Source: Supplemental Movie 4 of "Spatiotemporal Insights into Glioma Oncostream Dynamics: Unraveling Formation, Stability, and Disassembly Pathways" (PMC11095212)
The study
The authors culture GFP+ NPA mouse glioma cells (NRAS-G12V, p53 and ATRX knock-down; from a Sleeping Beauty mouse tumour model) on laminin-coated glass-bottom dishes. They film collective organisation under different cell densities and drugs. "Oncostreams" are their name for bundles of aligned, spindle-like cells.

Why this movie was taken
It is the test of the extracellular matrix. Cells were seeded at high density (2 × 10^5), left 36 h to self-organise, then given 15 U/ml collagenase, an enzyme that degrades collagen in the matrix, at a dose chosen to avoid significant cell death. Green is GFP, expressed by the tumour cells; there is no second marker. Single panel, confocal time-lapse with a 20X objective, one image every 10 min for 15 h after treatment (90 frames). The stated field is about 1190 × 1190 µm. No clock, scale bar or label is visible in the two frames seen. No untreated control is shown alongside.

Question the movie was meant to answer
Does collagenase treatment affect how the cells are arranged, shaped and moving, and if so, where and when?

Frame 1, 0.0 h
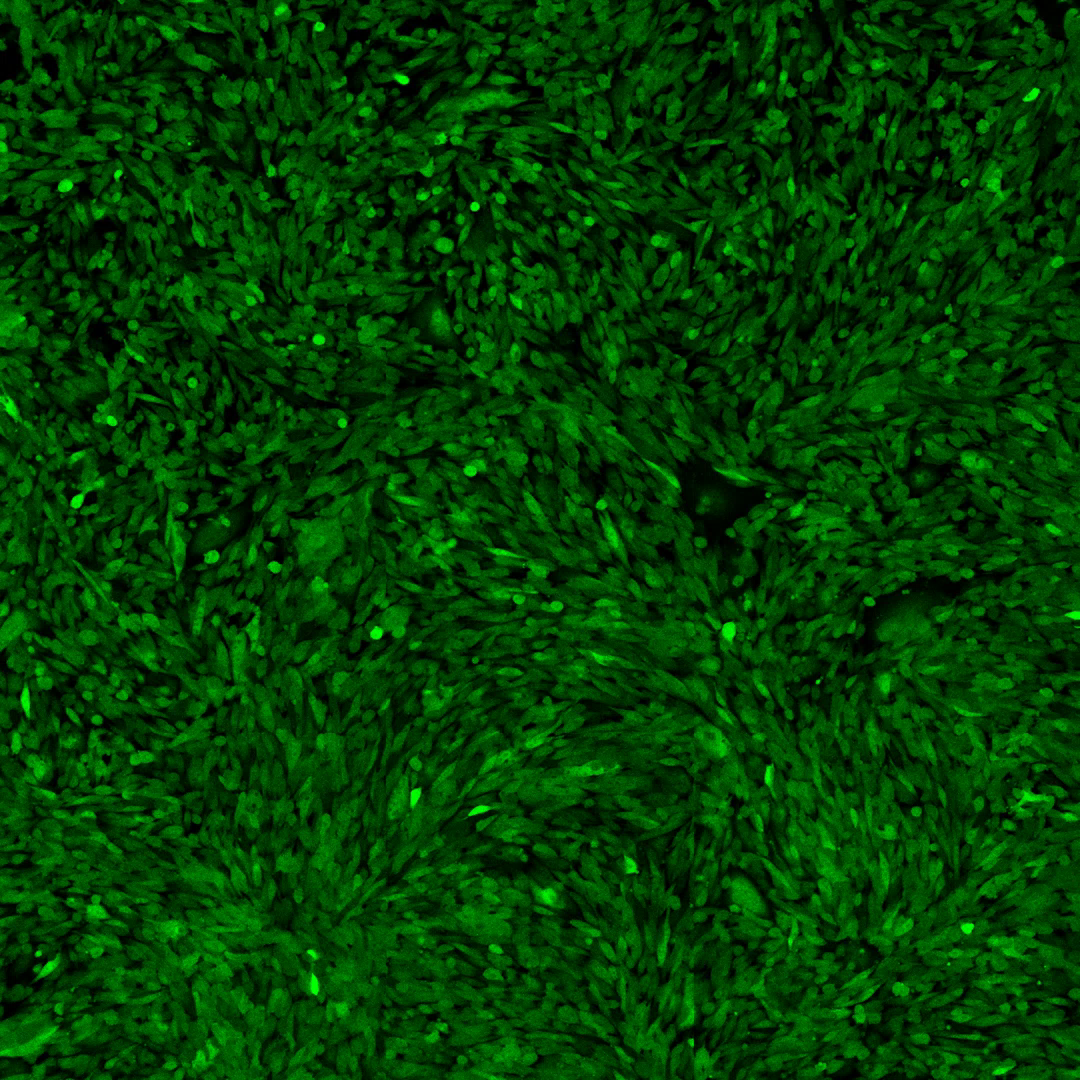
These mouse glioma cells have packed into a nearly continuous sheet, and after 36 h many have organised into oncostreams: neighbouring spindle cells share an axis, and their bundles bend and merge across many cell lengths. In other spindle-cell cultures, such order arises because crowded, elongated cells align as they crawl past one another. Integrins grip the matrix, here the laminin coating plus whatever the cells have deposited, while actomyosin drives movement and keeps each cell stretched.

Collagenase tests whether collagen in that matrix helps hold cells elongated and aligned. Laminin is not its main substrate, so some anchorage could survive; loss of grip would be expected to shorten or round the cells and loosen the bundles.

Order is already uneven. Long cells sweep in curved streams through the lower half, whereas the upper part holds more short or round cells, with mixed orientations and more small gaps. A few much larger, dimmer cells, probably flattened giant cells, occupy the biggest gaps. Scattered bright round cells could be dividing, loosely attached or dying; GFP cannot distinguish these. As filming starts after treatment, the upper disorder may be pre-existing or an early enzyme effect, and one frame cannot reveal movement.

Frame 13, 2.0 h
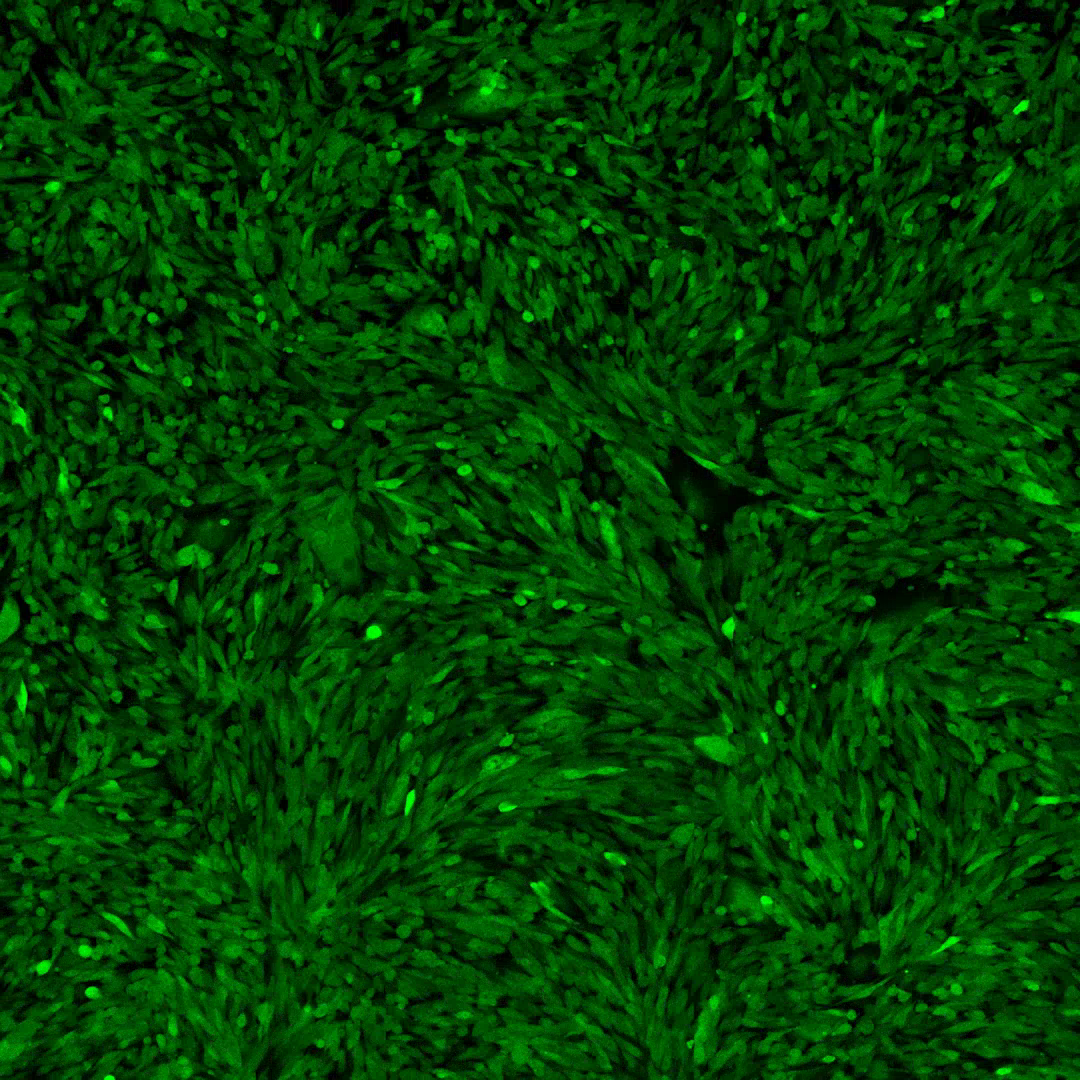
The glioma sheet holds together through the first two hours, with no sign that collagenase is dismantling the oncostreams. The curved streams in the lower half keep their course, and their cells remain spindle-shaped, if anything slightly longer and better aligned. The upper region is still mixed, but it has not collapsed into round cells; in its left part, small groups of spindle cells now share an axis more clearly.

The cells are still remodelling their contacts. Neighbours progressively crowd over the gap beside the right-hand giant cell, while small openings appear around the central gap, so space is being redistributed rather than lost from the sheet. Several bright cells barely move, whereas others shift or change shape, suggesting local shuffling more than fast collective flow.

Laminin-bound integrins and cell–cell crowding probably still support traction and alignment. Alternatively, collagen loss may be slow or incomplete; without a control, the frames cannot separate these possibilities.

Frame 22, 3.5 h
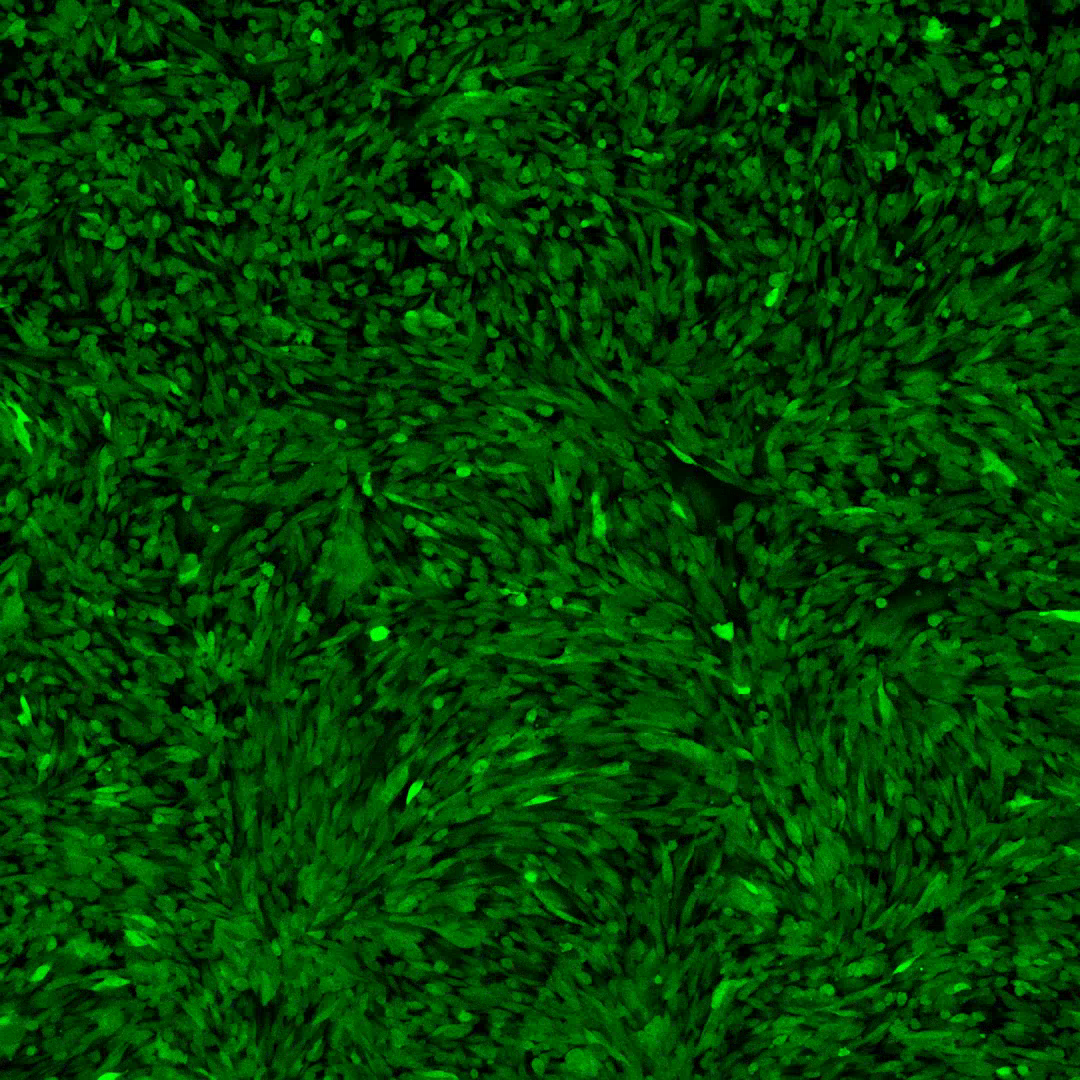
The glioma sheet now appears to be responding unevenly: the already disordered upper region loosens, while the lower oncostreams keep their curved course and spindle cells. Toward the upper left, more cells are short or round and small spaces between them become clearer, especially after about 3 h. The better alignment I noted there at 2 h has not spread or strengthened.

Partial loss of collagen-dependent grip would fit, because contractile actomyosin can shorten a cell whose adhesions weaken. Aligned neighbours and laminin attachment probably still brace the streams. However, the upper cells started shorter, and a small focus shift could exaggerate the gaps.

Traction is not lost generally. Neighbours fill the small lower-right gap and crowd the one beside the right-hand giant cell, while the central opening persists. The left-hand giant cell stays spread, although a bright spindle-shaped signal at its tip becomes compact, perhaps one cell retracting. The stream pattern barely moves, so cells exchange places locally without visible bulk flow.

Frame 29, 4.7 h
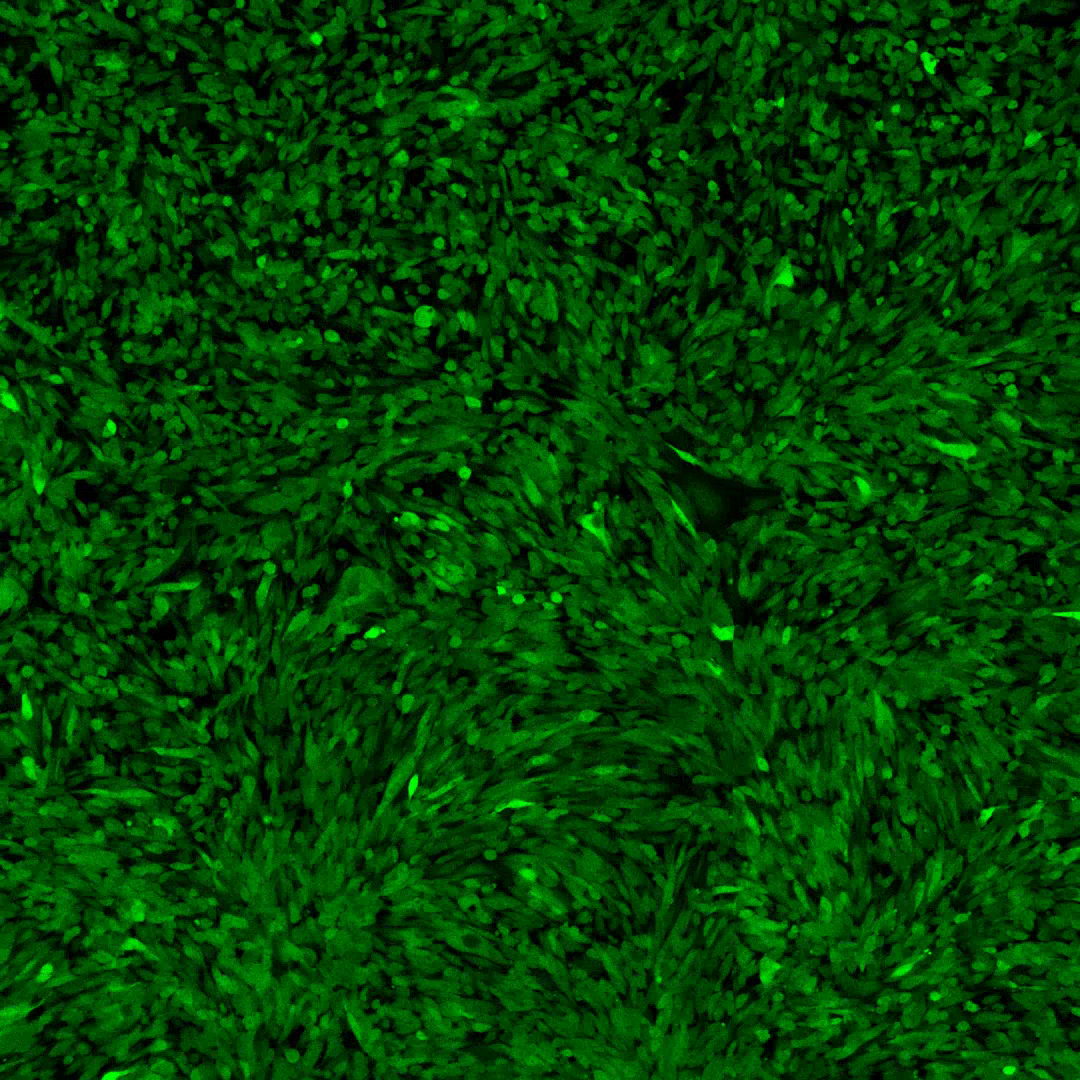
The upper glioma region keeps losing spindle order, and its loosening now extends farther across the top of the sheet. More cells there are short or oval with clear spaces between them, while the lower streams keep their curved course and mostly elongated cells. Weakening collagen-dependent adhesion remains a plausible cause, letting actomyosin tension shorten cells with fewer aligned neighbours. Enzyme penetration, initial packing or slight focus differences could also contribute.

Single cells show the loss of spreading more clearly. A large, angular cell in the upper left compacts after about 3.9 h and is a smooth sphere by 4.6 h, through either mitotic rounding or partial detachment. The left-hand giant cell draws in its tapered tip and becomes more compact.

Neighbours also pull back from the central opening, exposing more of the dim, flattened cell within it, yet they cover much of the gap beside the right-hand giant cell. The sheet is therefore still redistributing cells, without widespread detachment.

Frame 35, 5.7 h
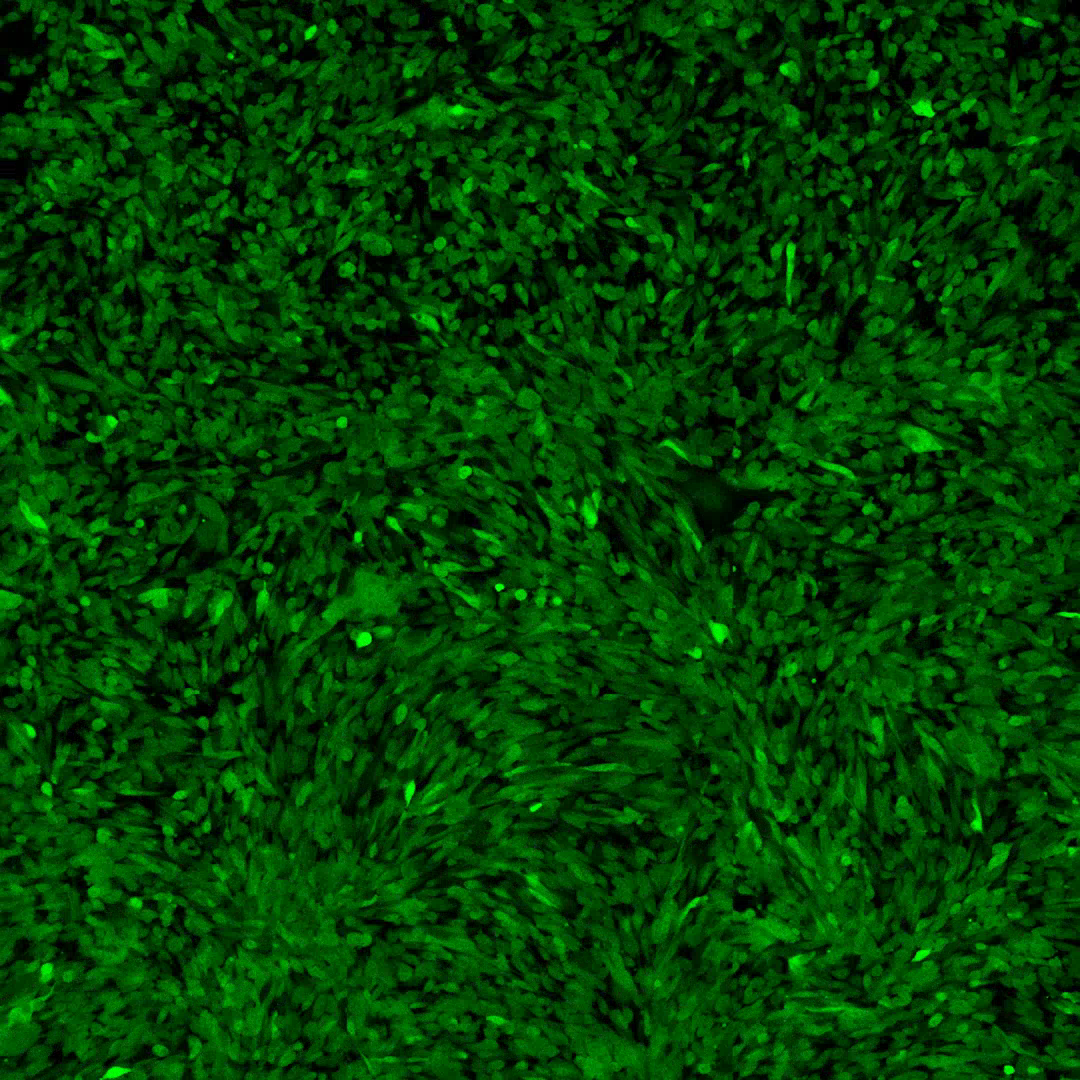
The glioma sheet keeps losing spindle order, and the disorder now reaches down into its middle. Just above the left-hand giant cell, a curved band of long cells breaks up gradually into shorter, less aligned ones. A cell-poor gap widens at the upper left corner. The lower arc keeps its course, though some of its cells look shorter. This fits a gradual loss of matrix grip that lets actomyosin shorten cells, but crowding or focus could contribute.

Individual cells still adhere and pull. The upper-left sphere becomes irregular by 4.9 h and has re-spread by 5.1 h, so its rounding was temporary and lasting detachment is ruled out. Mitosis fits the timing, but I cannot resolve two daughters. Farther right, a triangular cell stretches into a thin spindle within the disordered region, so collagenase has not abolished polarity or traction there. The left-hand giant cell spreads wider again, while a bright neighbour below it rounds up.

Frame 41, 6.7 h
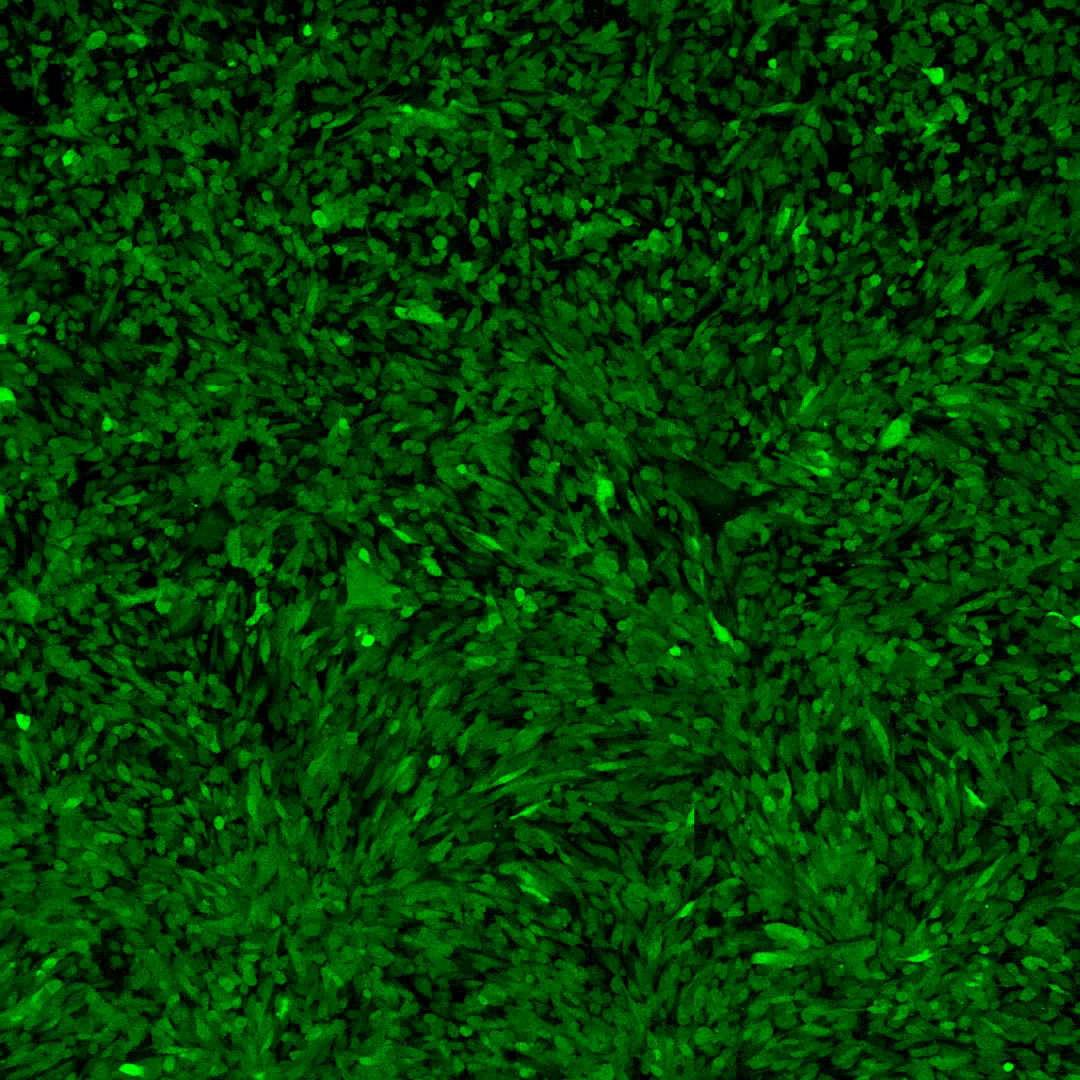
The glioma sheet now rearranges without losing much more order, so the loosening may be slowing. The upper half is still mostly short, randomly oriented cells; neighbours crawl into part of the upper-left gap, but that corner stays sparse overall, and some spaces above the left-hand giant cell have closed. The lower arc keeps its course, although its cells share an axis less closely than at 2 h. Collagenase may have already removed the most accessible collagen, leaving laminin grip and crowding to hold the rest; ordinary cell exchange could look the same.

Adhesion and contraction persist. The left-hand giant cell draws in its side and becomes angular by about 6.2 h, with pulled-in edges between pointed corners, as expected when actomyosin tension acts on a few remaining anchor points. Its bright neighbour stays round for the whole hour, long for simple mitotic rounding, so weak attachment or death is also possible. Below the central opening, a compact bright cell stretches into a spindle, showing that elongation is still possible here.

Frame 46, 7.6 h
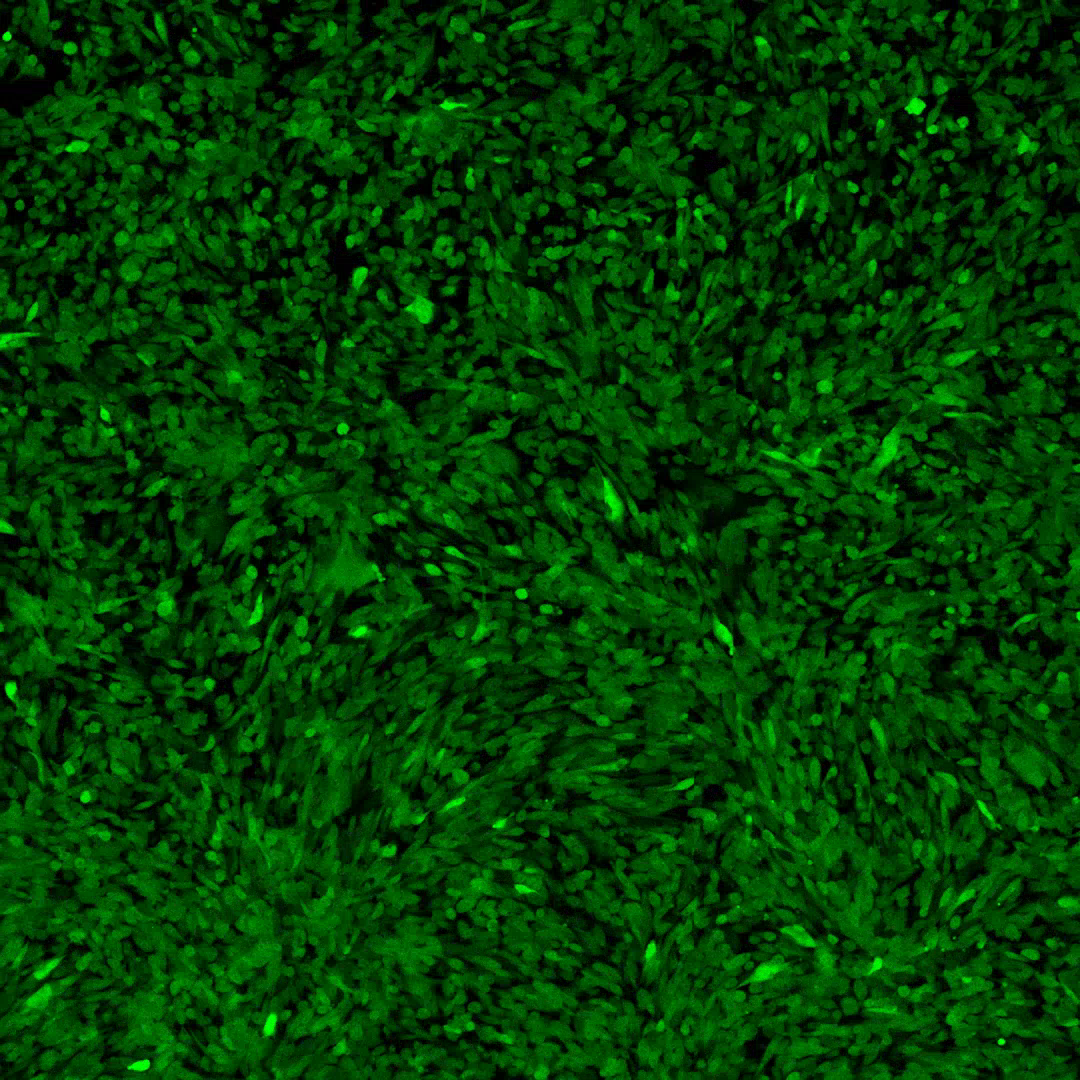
The upper glioma cells lose contact with one another again, so the slowdown I suggested at 6.7 h was at most a pause. From about 7.2 h, clear gaps open among short, round cells in the upper middle and upper right. The lower arc keeps its course, but roughly two-fifths of the alignment its cells shared at 2 h has gone, so it is loosening too.

Loosened cells can still crawl. Beside the new upper-middle gap, a bright cell passes from compact to triangular, round and then oval while moving about 60 µm, some two cell lengths, in half an hour; its larger neighbour stays in place and shortens from elongated to polygonal. Fewer aligned neighbours and less collagen grip may favour this weakly polarised crawling.

Farther down, two bright cells on either side of the central opening do the opposite, stretching into spindles along the local axis. Traction and guidance therefore persist there, probably through laminin and neighbours. Cells cover more of the dim giant cell in that opening, and the left-hand giant cell narrows, then spreads again. The round neighbour below it appears to elongate, which, if it is the same cell, argues against death.

